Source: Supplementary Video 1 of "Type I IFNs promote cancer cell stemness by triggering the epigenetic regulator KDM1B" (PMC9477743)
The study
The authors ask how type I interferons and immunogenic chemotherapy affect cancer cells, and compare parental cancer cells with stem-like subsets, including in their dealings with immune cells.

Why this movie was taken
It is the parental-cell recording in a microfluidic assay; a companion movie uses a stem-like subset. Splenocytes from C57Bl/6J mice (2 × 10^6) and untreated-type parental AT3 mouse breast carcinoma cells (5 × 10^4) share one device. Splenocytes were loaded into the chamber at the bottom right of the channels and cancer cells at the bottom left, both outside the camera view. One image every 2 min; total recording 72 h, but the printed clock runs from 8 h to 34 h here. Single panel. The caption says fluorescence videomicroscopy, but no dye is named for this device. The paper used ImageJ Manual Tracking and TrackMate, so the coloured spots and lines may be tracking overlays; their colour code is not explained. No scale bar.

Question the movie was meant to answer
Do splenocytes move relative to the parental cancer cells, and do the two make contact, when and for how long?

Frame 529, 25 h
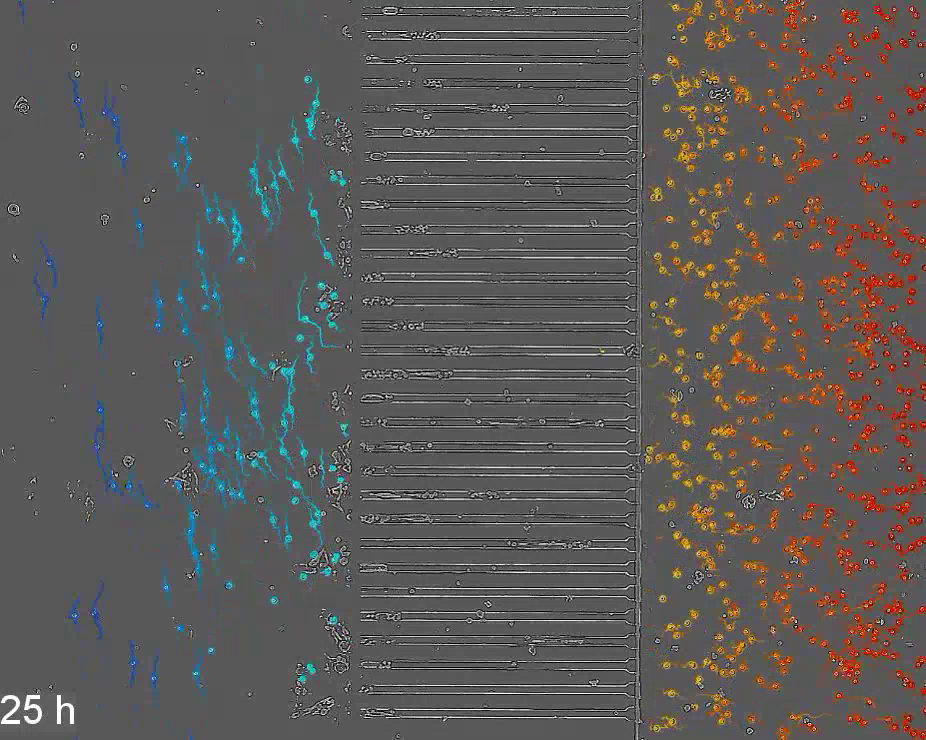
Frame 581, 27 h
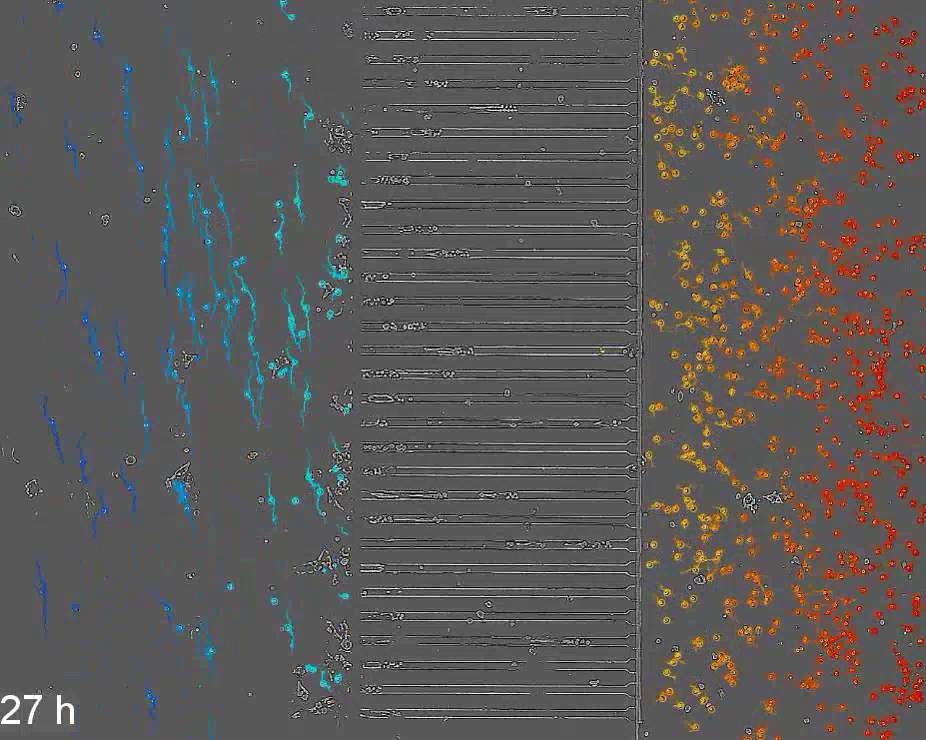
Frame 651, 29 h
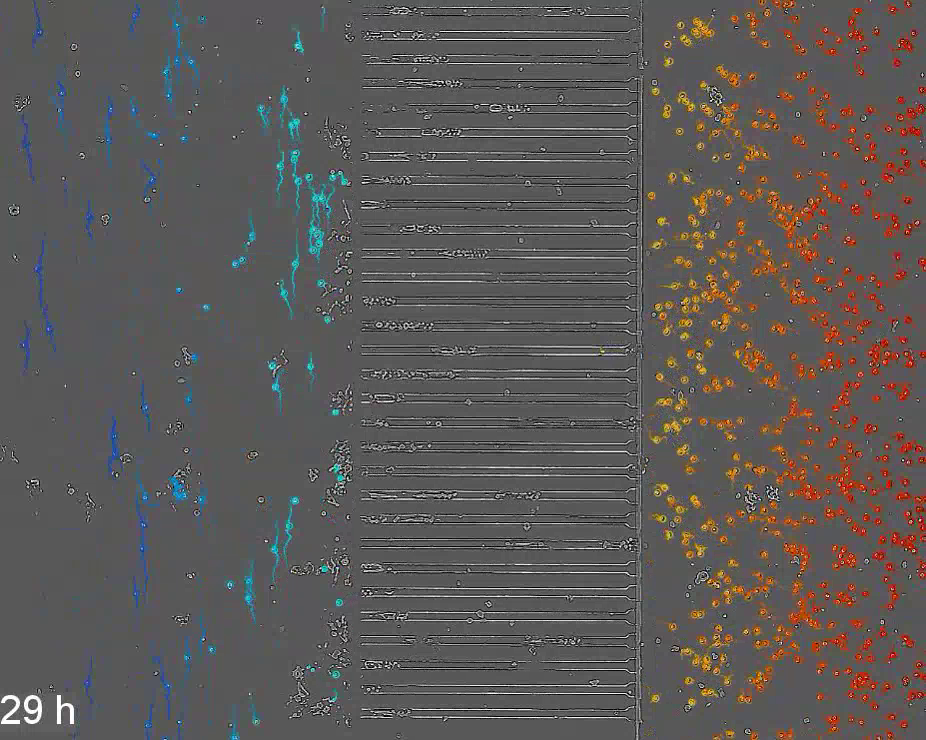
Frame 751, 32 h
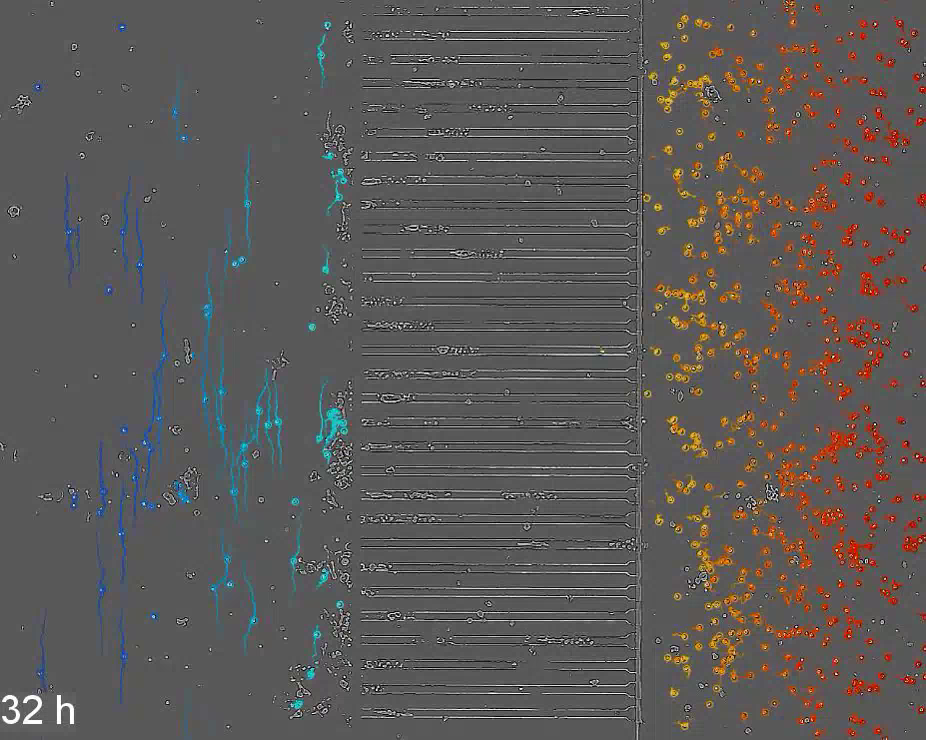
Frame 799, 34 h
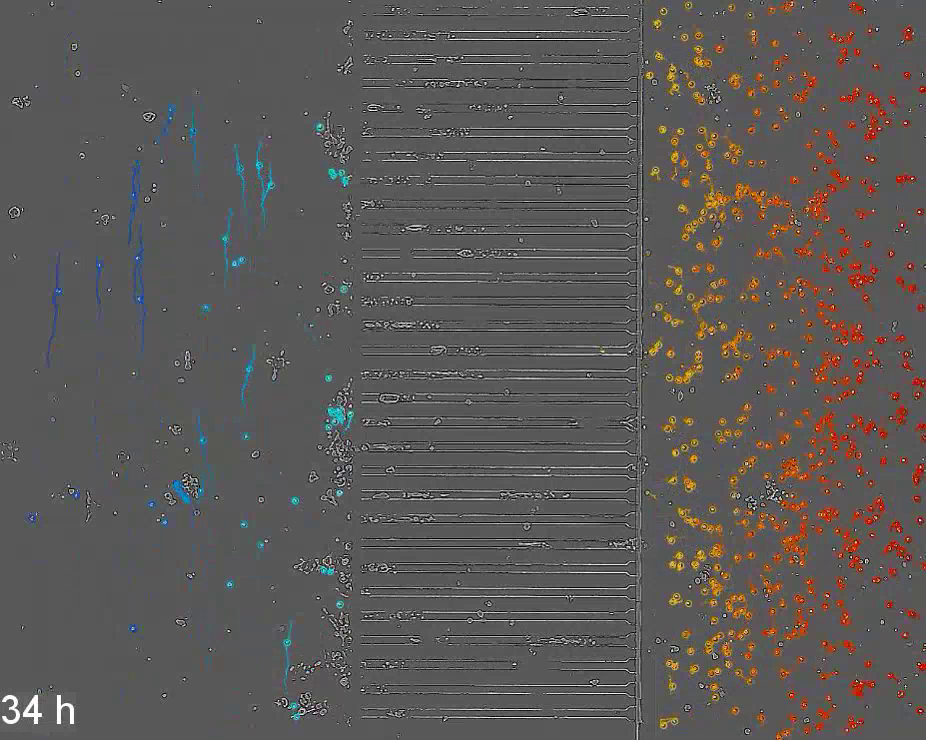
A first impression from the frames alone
AT3 cells collapse one after another at a site of hours-long splenocyte contact. Frames and earlier close-up notes: about half a dozen splenocytes stay lodged from about 25 h. A small AT3 cell touched by passing splenocytes shrinks to a remnant at about 27 h, a contacted AT3 cell rounds at about 32 h and fragments, and its larger neighbour shrinks and blebs at about 33 h. A nearby lone AT3 cell keeps its shape. Known: cytotoxic lymphocytes can cause rounding, blebbing and fragmentation, sometimes through several sublethal hits. Inference: the spacing and grouping could mean cumulative or serial killing, or a local toxic effect spreading from the first dying cell. Untreated parental targets and bulk splenocytes with no stated priming make killing unexpected. Spontaneous death is not excluded.

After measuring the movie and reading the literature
Tumour cells collapse with and without lodged splenocytes
Breast tumour cells holding spleen cells for hours do collapse one after another, but all seven cells or groups scored in that small area collapsed within about 11 hours, including two with no lasting contact on film, so the movies cannot say whether contact killed them.

No AT3-only device, death reporter or effector depletion is available, so what kills these cells cannot be tested here.

The first reader saw AT3 cells collapse in turn where splenocytes stay lodged, while a lone neighbour survived. The collapses are real. The contrast is not.

Supplementary Video 3 is a brightfield crop of this site, and registration shows that it runs from about 27 to 38.5 h, past the main movie. The left group cell retracts within one 2-min interval at about 32.5 h, and its right neighbours shrink and bleb at about 33.8 h, with splenocytes beside them in 99% of scored frames. Drift, duplicate frames and brightness do not explain this. One round cell at the site re-spread and may have been dividing.

The lone neighbour collapses at about 35 h, just after the main movie ends. In all, 7 of 7 scored outlines in this field collapse. Two of the seven had no lasting contact on film, and one of these, seen for only 28 min, condensed before the group did. Contact fraction does not predict collapse time (rho -0.36, p=0.43, n=7), and spread from the group is not detected (Mantel rho 0.18, p=0.20; distance from the group rho 0.51, p=0.19; eight events). Both tests have little power.

Several measurements go against calling contact irrelevant. All seven outlines had more contact than the background median (87th-97th percentile). The two cells without lasting contact were touched about 16 and 2-4 min before collapsing. AT3 cells divided before splenocytes arrived, and no collapse was seen by eye in the tiled regions. On the other side, the upper-right cell had splenocytes at it from about 20 h and lasted to about 37.5 h, and a referee flagged control AT3 death in another assay of this paper.

My reading is a die-off shared by the cells in this one field, with splenocyte-driven death (0.5) and culture stress (0.4) about equally likely. I claim nothing for cells outside the field; many round cells elsewhere changed little.

The authors chose this site, called it 'productive', and plotted contact times of about 350-720 min, but in the passages found they do not count AT3 death. The nearest opened paper, on additive CTL killing, used reporters and specific T cells. What is left as new is small: an uncounted collapse of cells at a site the authors already show. An AT3-only device with a caspase reporter would decide it.

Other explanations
1. Cumulative or serial killing at the lodged contacts (0.2, part of the 0.5). For: 99% contact in both group outlines and abrupt retraction, blebbing, fragmentation. Against: small_left condensed first, and contact does not predict time.
2. Local toxicity spreading from a first dying cell (0.07, part of the 0.5). For: the upper round cell lysed in the same interval as the left group cell retracted. Against: distance against time difference over 8 events, Mantel rho 0.18, p=0.20; distance from the group against time, rho 0.51, p=0.19. Both positive but not significant; too few events to exclude it.
3. Spontaneous or culture-stress death (0.4). For: collapse in 7 of 7; a referee flagged control AT3 death in another assay of this paper and the authors cited technical issues. Against: early division and no collapse seen by eye before arrival; above-median contact in 7 of 7.
4. External disturbance (within other, 0.1). For: two near-coincident event pairs, f165-166 and f206-208, and slightly raised frame difference at f165-166. Against: flat brightness.
5. Mitosis: probable for the one cell that re-spread, not for the fragmenting ones.

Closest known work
Nearest: PMC8410835 (opened, passages): CTL kill solid-tumour cells by additive sublethal hits over serial contacts. Same: repeated contacts before death. Differs: antigen-specific CTL, perforin and damage reporters, decay kinetics. Left as new here: only death-like collapse of AT3 beside bulk splenocytes, cause untested.
PMC8034728 (opened, passages): on chip, death caused by T cells or doxorubicin promotes neighbour death. Differs: caspase reporter, specific T cells, cells-alone control.
PMC5630614 (opened, passages): PBMC converging on doxorubicin-treated cancer cells on a chip; migration analysis.
PMC1828617 (abstract opening only): IL-2-activated human NK cells kill serially.
PMC9477743 (source): same site shown as a persistent, productive interaction.

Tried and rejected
My first reading, that contact was unrelated to collapse, was narrowed: with matched background windows all seven outlines lie at the 87th-97th percentile, and the lone cell is not contact-free. Contact fraction against collapse time: not significant. Spatial spread: not significant, underpowered. Stem-like movies as a control: unusable. Detector scored 8-34% on empty polygons, so low fractions are not proof of contact or of its absence. Chamber-wide count not made; the pre-arrival baseline is by eye in tiled regions only. In the upper-left region most round cells changed little, so no chamber-wide die-off is claimed.

